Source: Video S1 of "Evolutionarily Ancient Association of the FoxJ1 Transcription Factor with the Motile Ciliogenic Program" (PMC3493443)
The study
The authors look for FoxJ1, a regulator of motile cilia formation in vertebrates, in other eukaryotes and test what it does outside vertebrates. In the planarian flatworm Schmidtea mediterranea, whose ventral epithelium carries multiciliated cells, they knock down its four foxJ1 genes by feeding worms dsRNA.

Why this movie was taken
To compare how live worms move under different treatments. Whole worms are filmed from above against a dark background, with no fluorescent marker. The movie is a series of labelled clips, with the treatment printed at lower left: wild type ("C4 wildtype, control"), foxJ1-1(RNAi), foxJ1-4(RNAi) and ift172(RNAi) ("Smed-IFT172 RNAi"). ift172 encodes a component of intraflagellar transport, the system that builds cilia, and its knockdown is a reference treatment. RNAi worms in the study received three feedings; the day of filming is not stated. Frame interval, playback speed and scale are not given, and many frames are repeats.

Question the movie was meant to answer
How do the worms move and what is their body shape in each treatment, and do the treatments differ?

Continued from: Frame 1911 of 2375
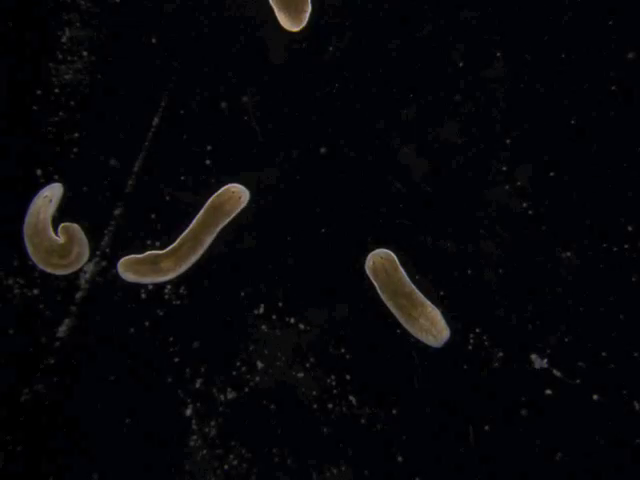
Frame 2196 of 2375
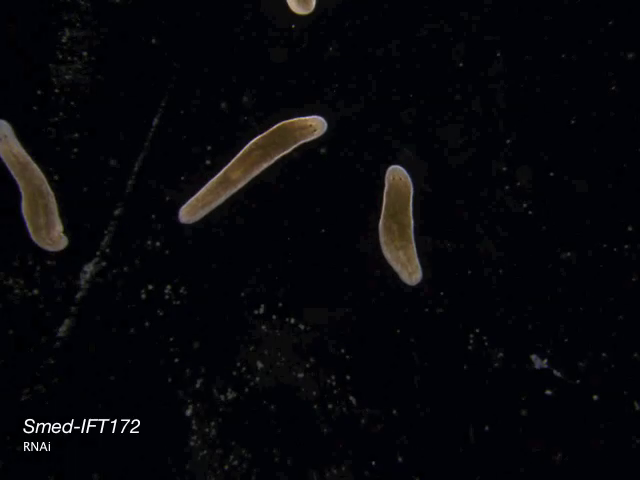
The ift172(RNAi) worms are inching by body-wall muscle, as expected if cilium assembly has failed and ventral cilia no longer carry them. The worm nearest the middle holds its tail, pulls it up, holds it, pulls it up again and holds it once more. Its right-hand neighbour does the same out of step with it: the head reaches out while the tail nearly stops, then the rear catches up. That neighbour twice lengthens by roughly 15–20% and recloses. The partly visible worm's tail stays put, then is pulled up and held.

In both fully visible inching worms a broad region starts as a flared head, travels down the trunk and reaches the rear, with another following. The head stalls while it is broad and advances while slim, and the tail is likewise held when the rear is broad. Each shortened region therefore seems to anchor as muscle moves the slim parts, a tailward peristaltic wave. The curled worm gradually unrolls as it advances, so its posture was at least partly a turn. Stoutness comes and goes, favouring contraction over swelling.

Several worms thus share the foxJ1-4(RNAi) gait, strengthening a ciliary explanation there, although the cilia are unseen and general decline remains possible.

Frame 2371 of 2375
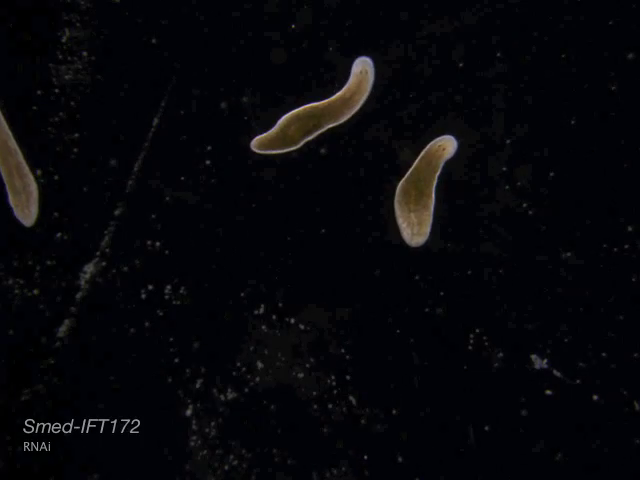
The ift172(RNAi) worms are still inching by body-wall muscle as their clip ends, so weak ciliary thrust looks sustained. The middle worm's tail is pulled up, then stays put while its head narrows and flares, then is drawn up in one long pull as the head swings right and sharply left. Its right-hand neighbour turns right and lengthens by roughly 20% while its tail is held, then recloses into a stout shape, probably as longitudinal muscle shortens. Broad regions keep travelling from head to tail in both. Their holds now largely coincide, but the partly visible worm's tail slips slightly back while theirs advance and is pulled abruptly out of view while theirs are held, so repeated frames cannot explain the holds.

In these clips, ift172(RNAi) and foxJ1-4(RNAi) worms share this gait, whereas the control and foxJ1-1(RNAi) worms glide. This fits foxJ1-4 supporting motile cilia in the ventral epithelium, with foxJ1-1 dispensable, compensated or insufficiently depleted. Head swinging adds some unevenness, gross swelling remains absent, and proof of a ciliary defect would need the cilia themselves to be seen.

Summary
Planarians glide when multiciliated cells of the ventral epithelium beat against secreted mucus, while body-wall muscle steers. The control worm (frames 111–451) does this: head and tail advance together, length stays nearly constant in its steady stretch, and muscle bends the front before the trunk follows. The foxJ1-1(RNAi) worm (about 461–891) also glides, lengthening by roughly a quarter out of one turn, with a single brief shortening of about 6% as the turn began and the field shifted. The foxJ1-4(RNAi) worm (about 901–1821) instead moves by tailward waves of broadening: the head reaches while the tail is held, then the tail is pulled up, six times at fairly regular spacing. Muscle has probably taken over from weakened cilia. The ift172(RNAi) worms (about 1831–2371), in which cilium assembly should fail, share this gait, with similar but stronger waves; one neighbour repeatedly stretches by roughly 15–20% and recloses. The cilia are never resolved, so their state is inferred from gait.

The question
The treatments differ, and the movie answers this clearly for gait in these individuals. Control (frames 241–436) and foxJ1-1(RNAi) (746–886) worms glide with smooth, elongated, tapered bodies, covering about 0.006 body lengths per movie frame with the tail almost never still. The foxJ1-4(RNAi) worm (1266–1811) and ift172(RNAi) worms (2196–2371) inch, with waists, shoulders and alternately slender and stout outlines, at about 0.001–0.002 body lengths per frame and with the tail nearly still for 40–50% of the time. Why they differ is only partly answered. The resemblance to ift172 knockdown supports a ciliary cause for foxJ1-4, but cilia are unseen, the first three treatments each follow one worm, and unknown playback speed limits the comparison of pace. foxJ1-1 could be dispensable, compensated or insufficiently depleted. The other two foxJ1 genes are not shown.

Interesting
First, no inching worm is grossly swollen, although planarians whose cilia fail to assemble can bloat because protonephridial flame cells depend on cilia (PMC4799839). Fluid balance may fail later, or need less ciliary function than gliding. I am fairly sure gross swelling is absent, but unsure why. Daily filming after feeding, with protonephridial cilia stained, would test this.

Second, the inching is a rhythm: broad regions pass from head to tail, one wave about every 130 movie frames in both the foxJ1-4(RNAi) and ift172(RNAi) worms, and the tail is held while the rear is broad and moves while it is slim. Head-to-tail waves and modest length changes, well below the roughly 40–50% of noxious-stimulus scrunching (PMC6894859), fit the peristalsis known after cilia are disrupted (PMC9362985) rather than an escape gait. Loss of thrust might release a neural rhythm that gliding normally suppresses. I am confident of the waves, but that mechanism is a guess. Filming at a known rate, then silencing neural signalling in ift172(RNAi) worms, would test it.

Third, the control's pace rises to about twice its cruising rate (near frame 350) and falls by half around its last turn (by about frame 400), while drifting particles show no such change. Ciliary beating may be modulated, or bending may misalign the thrust as the worm turns. The change of pace is convincing in one worm, but its cause is unknown. High-speed imaging of ventral cilia and particle flow in turning worms would separate these.

